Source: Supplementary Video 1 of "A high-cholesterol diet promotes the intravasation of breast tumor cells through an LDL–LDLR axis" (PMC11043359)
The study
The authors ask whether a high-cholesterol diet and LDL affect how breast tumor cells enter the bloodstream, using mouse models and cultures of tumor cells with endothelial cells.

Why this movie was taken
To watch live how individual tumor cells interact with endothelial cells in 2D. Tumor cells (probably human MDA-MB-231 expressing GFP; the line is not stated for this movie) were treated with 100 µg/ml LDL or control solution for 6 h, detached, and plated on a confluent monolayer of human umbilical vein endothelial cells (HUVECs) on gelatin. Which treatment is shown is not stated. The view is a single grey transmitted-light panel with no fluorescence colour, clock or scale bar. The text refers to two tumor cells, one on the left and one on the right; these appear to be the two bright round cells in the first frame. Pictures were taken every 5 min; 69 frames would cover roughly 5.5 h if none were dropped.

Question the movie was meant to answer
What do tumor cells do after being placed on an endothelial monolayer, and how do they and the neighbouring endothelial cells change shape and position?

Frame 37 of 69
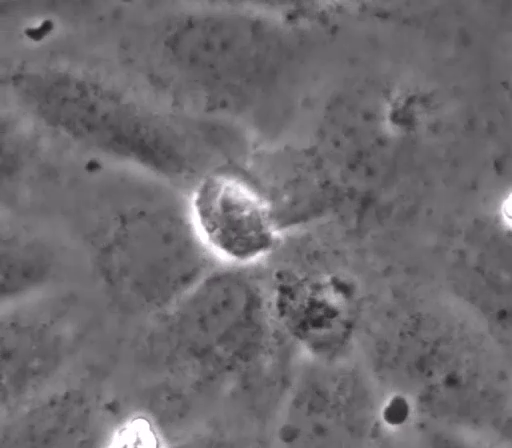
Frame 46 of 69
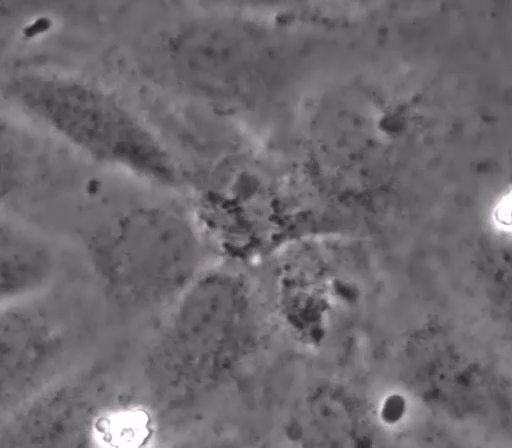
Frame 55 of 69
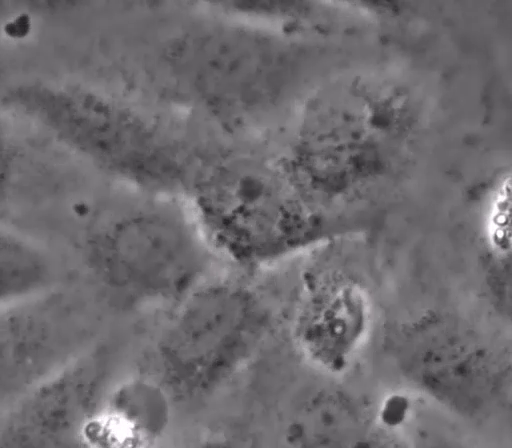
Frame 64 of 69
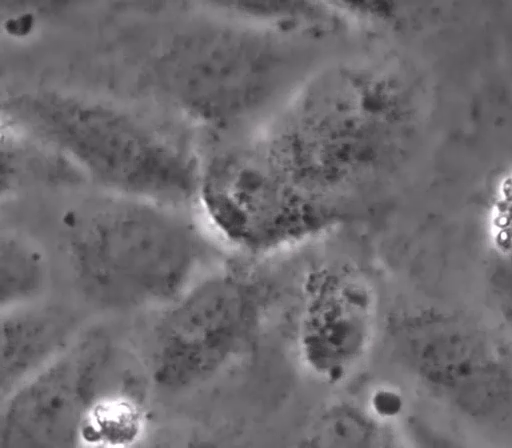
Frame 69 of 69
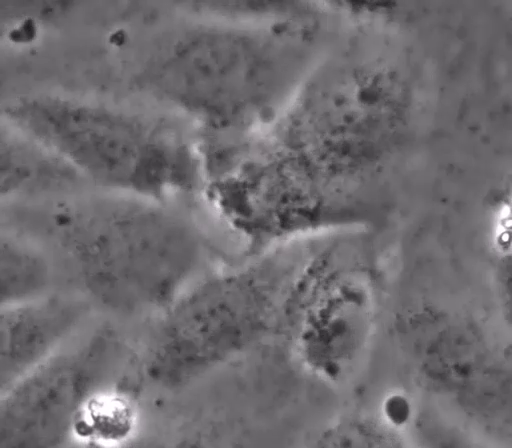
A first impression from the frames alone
The flattened right cell regains a sharp oval outline inside a wider flat area, a possible cell-in-cell or under-sheet arrangement. Seen: in frame 49 the cell is a compact cluster of dark vesicles with a faint outline and a separate dark knob at its side. By frame 51 a sharp oval rim encloses the vesicles, a bright-centred vacuole is clear, and the separate knob is no longer distinct. The oval then lasts to the end, surrounded by smooth flat cytoplasm that reaches the curved border. Known: phase-bright tumor cells normally darken as they spread and would not be expected to regain a rim. Inference: the cell may have re-contracted beneath or inside a HUVEC (engulfment or entosis-like), may be re-emerging, or may be swelling under stress. A return of tension after apparent incorporation does not fit a simple one-way insertion.

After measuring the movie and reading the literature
Flattened tumor cell briefly regains a sharp outline
One of the three flattened tumor cells filmed on a sheet of blood-vessel cells suddenly regained a closed, bright oval outline and then lost most of it again over about ten to fifteen frames; the images cannot show why, or whether the cell lay in, under or inside an endothelial cell.

What cannot be settled comes first. Whether this tumor cell lay in, under or inside an endothelial cell needs z-stacks and labels that the film lacks. The one proxy available, loss of a thin margin around the cell when the outline forms, was not supported.

What is seen is one event in one of three flattened tumor cells. The right cell loses its halo around frames 22-28 and flattens; the authors call this intercalation. Between frames 49 and 50 a bright outline closes around it. This is the largest of its 35 steps after flattening, 12.0 against a median of 7.07, or 5.2 robust SD; the largest steps of the two other cells are 3.9 and 3.5. Rim height rises from 25.5 at frame 49 to 40.6 at 51, whichever centre is used. Nearby debris does not change focus at that step.

Several results weaken the story. The significance depends on the baseline (4.2 to 8 SD). One of five endothelial windows also changed more than usual, by about 2.8 SD. Part of the rim was already growing at the lower left before frame 49, so only closure is abrupt. The left cell later regains bright edges too, though it reaches comparable closure in only one frame. Movie 2's cell shows nothing similar.

The first description also needs correcting. The strong rim does not last: by frames 64-69 it is back to earlier values, with a softer outline left. The cell lengthens and does not shrink: end granules go from 65.9 to 89.8 pixels apart by frame 55, mostly after the rim forms.

The most likely reading is an ordinary transient shape change in a spread cell, cause unknown. A small tail on the oval hints at a released attachment, but that is inference. A separate nucleus in the smooth area below suggests endothelial cytoplasm there, so an under-sheet position stays open; breast cancer cells covered by endothelium are documented (PMC6433661). Full engulfment is unlikely.

The paper does not report the event, and Fig. 2C appears to stop before it. The nearest known result is uveal melanoma cells that intercalate, later round up and pass underneath (PMC4266671). What remains new is small: a brief re-outlining in place, in one unlabelled cell, with treatment unstated.

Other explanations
(a) Cell under or wrapped by a HUVEC and partly uncovered or bulging, about 28%. FOR: the smooth area below the oval contains its own round nucleus with nucleolus near (330,410), so at least that area is probably endothelial (by eye); breast cancer cells covered by endothelial processes are known (PMC6433661); expansion at release would fit a check. AGAINST: no overlapping edge seen; authors call this cell intercalated. Test needed: z-stack with membrane label, not available.
(b) Full engulfment or entosis, about 5%. FOR: closed oval inside flat cytoplasm. AGAINST: no crescent host nucleus or vacuolar gap seen; outline softens again.
(c) Swelling, stress or early death, about 9%. FOR: textured area grows by about a third, vacuole appears. AGAINST: vacuole resolves, rim fades, no lysis by frame 69. No viability dye.
(d) Tumor nucleus outline, about 2%: oval about 70-80 px wide, holds all granules and has a bright halo; neighbour's nuclear ring is about 57 px (by eye).
(e) Focus jump or splice, below 1%.
Mitotic rounding is unlikely: no sphere, no division by frame 69.

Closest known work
Nearest: PMC4266671 (opened in passages): uveal melanoma cells intercalate, flatten, then after an extended time round up and migrate underneath, from about 135 min. Same: shape reversal after intercalation. Different: tumor and endothelial type, and those cells leave while this one stays and its rim fades. It also says that in its early time frame essentially no intercalated cell reversed course.
PMC4183660 (opened in passages): MDA-MB-231 incorporation into HUVEC by phase contrast; endothelial cells, not tumor cells, are described rounding up.
PMC8199973 (opened in passages): BT20 and SUM149 incorporation into HUVEC, with duration.
PMC6433661 (opened in passages): breast cancer cells completely covered by brain endothelial processes, fixed EM.
PMC10238207 (opened in passages): forces in transmigration, background only.
PMC8331046 (abstract only): breast cancer cells enter and exit HUVEC networks.
Left as new: only the brief, in-place re-outlining of one breast tumor cell after flattening.

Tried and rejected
Focus shift, display scaling, drift and repeated frames at 49-50. Centre-choice artefact in the rim measure. Whole-cell shrinkage. Lasting rim. Nuclear outline. Loss of a visible thin margin: tested, not supported. Uniqueness of edge brightening: not supported, the left cell brightens too. Repeat in movie 2: none. Literature searches for live endothelial engulfment, re-emergence or heterotypic cell-in-cell found no matching event.

